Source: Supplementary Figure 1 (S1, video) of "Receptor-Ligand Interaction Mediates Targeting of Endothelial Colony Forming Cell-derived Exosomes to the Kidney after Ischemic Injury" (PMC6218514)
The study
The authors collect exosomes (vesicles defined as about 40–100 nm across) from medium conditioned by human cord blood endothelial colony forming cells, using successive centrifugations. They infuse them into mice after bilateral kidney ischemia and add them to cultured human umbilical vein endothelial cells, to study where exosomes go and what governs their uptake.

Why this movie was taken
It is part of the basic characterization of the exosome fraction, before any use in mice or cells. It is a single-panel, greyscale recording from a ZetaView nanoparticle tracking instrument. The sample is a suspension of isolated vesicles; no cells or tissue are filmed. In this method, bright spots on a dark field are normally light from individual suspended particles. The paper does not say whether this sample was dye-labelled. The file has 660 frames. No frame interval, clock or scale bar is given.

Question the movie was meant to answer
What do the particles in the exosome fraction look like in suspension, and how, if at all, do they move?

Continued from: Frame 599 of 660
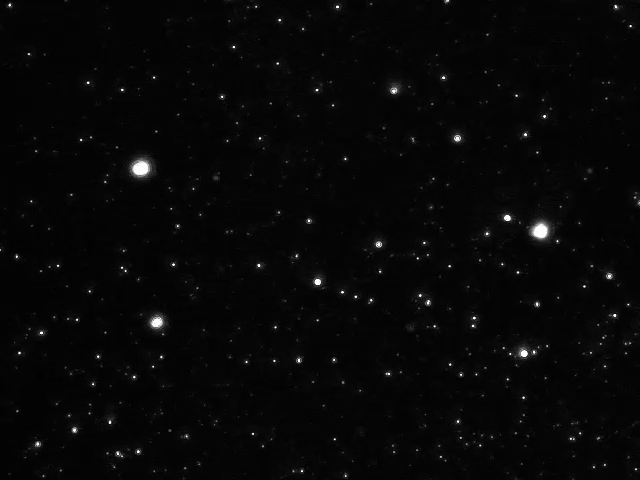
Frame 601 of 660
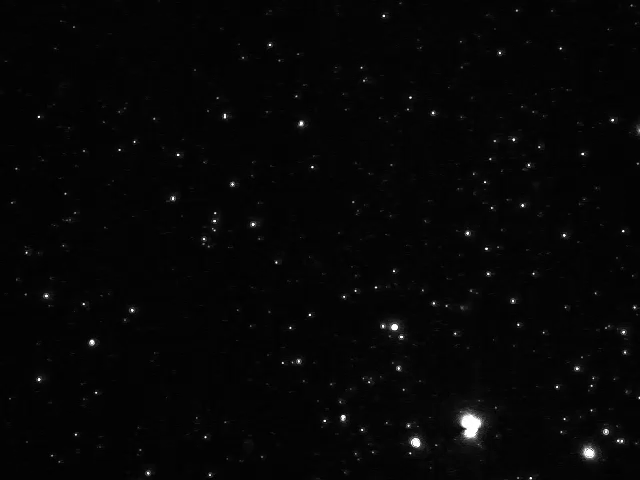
The instrument has probably moved to the eleventh and, on the 60-frame schedule, last part of the suspension, so the vesicles themselves have not changed. The whole population is replaced in one step with no shared shift, and the new set then holds its place.

Faint, separate particles still predominate, as expected of mostly dispersed vesicles, but one body is by far the brightest, with several merged lobes and a deep notch. A clump of vesicles or co-isolated debris is the likeliest source, though overlap in depth or interference within saturated scattered light could look similar. A bright particle with two close companions may be a loose cluster or chance neighbours.

Many of the faintest particles are smeared just after this jump, probably by compression, so my earlier comparisons of faint-particle numbers from such frames were unreliable. If flow varies smoothly across the chamber, and this position continues the last few, this set should drift steadily and somewhat less than the last.

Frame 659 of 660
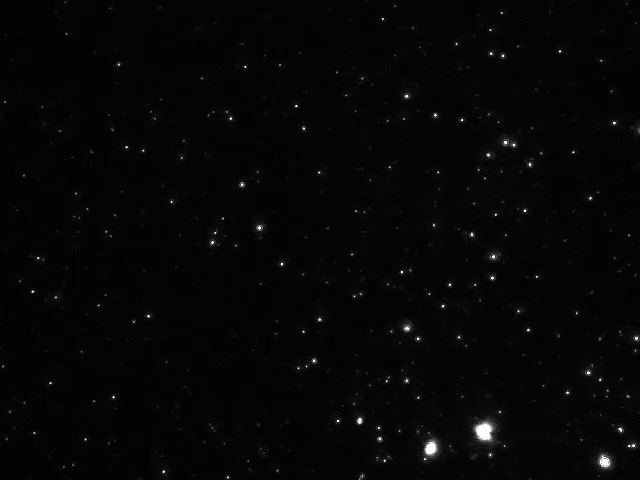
The suspending fluid carries the last set of vesicles more slowly still: those near the slow edge slip slightly backward, and those near the opposite edge advance by about 2% of the field's width, at a constant rate. The drift has thus risen to a maximum near the middle of the series and fallen again, in steps between positions. That fits a flow profile across the chamber better than a flow dying away, though position and time are still confounded.

Brownian motion is easier to see against this weak drift. With drift subtracted, squared displacement grows nearly in proportion to time, along and across the flow, and faint particles spread about twice as fast as bright ones. A short column of modest particles loses its alignment, and the bright particle's two companions spread to about a third farther apart. Ordinary diffusion is enough to separate them, so that trio was probably not rigidly attached.

The brightest body cycles through lobed, round and oblong shapes while drifting with its neighbours, as a tumbling clump would, though saturated scatter blurs its outline. Elsewhere a huge body flares briefly while moving toward the slow edge and is lost, and another vanishes early, probably through depth.

Overall, the fraction behaves as passive, mostly dispersed particles with a larger minority; nothing here identifies them as exosomes.

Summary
Vesicles released by endothelial colony forming cells, with whatever co-purifies with them, behave here as passive particles in fluid. Exosomes carry membrane, protein and RNA but have no motor, so they move by Brownian collisions and bulk flow. The whole population was replaced every 60 frames, at about frames 61, 121, 181, 241, 301, 361, 421, 481, 541 and 601. This probably reflects programmed sampling of 11 positions, so the movie shows different parts of one suspension, not one population changing. At every position, fluid carried particles in a common, sheared drift at a constant rate. Per position, the fastest edge moved about 5% of the field's width at first, about 8% at the fourth to sixth positions, and about 2% at the last. A rise then fall, in steps between positions, fits a flow profile across the chamber better than a flow dying away, although position and time are confounded. Around this drift the particles diffused. Faint, separate particles predominated throughout. A few large bodies flared, dimmed and changed outline independently, probably by tumbling or moving through depth.

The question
The movie answers most of it. The particles look like mostly separate points of very unequal brightness, with a minority of large, lobed or irregular bodies (frames 67, 181, 481). Their net movement is passive, sheared drift, and none shows self-directed motion. Brownian motion is also present at all positions: with drift subtracted, squared displacement grows nearly in proportion to time, along and across the flow. Diffusion falls steadily with brightness, and the brightest tracked particles diffuse about 2.5 times more slowly than the faintest. Since diffusion is inversely proportional to hydrodynamic diameter, they are probably about 2.5 times larger on average. Brightness is still a weak guide for any one particle, because flaring and depth change it. With no time or distance scale, absolute size cannot be given, and nothing identifies the particles as exosomes.

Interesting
First, large flickering bodies recur (frames 157–179, 361–419, 601–659). Clumped vesicles or co-isolated debris could distort protein-based dosing and alter capture by tissue. I am fairly confident that large material is present, but unsure of its makeup. Cryo-electron microscopy, detergent lysis and tetraspanin labelling, before and after size-exclusion chromatography, would test this.

Second, some close neighbours keep their spacing through drift (frames 361–419, 421–479), while a trio spreads apart (601–659). The vesicles may include both attached and merely neighbouring particles; confidence is low to moderate. Two-colour labelling of separate batches, mixing and dilution would show whether new pairs form and persist.

Third, some large bodies leave the common drift: one runs backward by about 7% of the field's width (frames 181–213), one outruns its neighbours fourfold (245–295), and others cross the flow toward either edge (313–333, 579–599, 641–651). Opposite directions argue against settling alone, as does a cross-drift that is the same for faint and bright particles. Fluid layers at other depths or local convection are likelier; confidence is moderate. Tracking in depth with gravity's direction known would separate these.

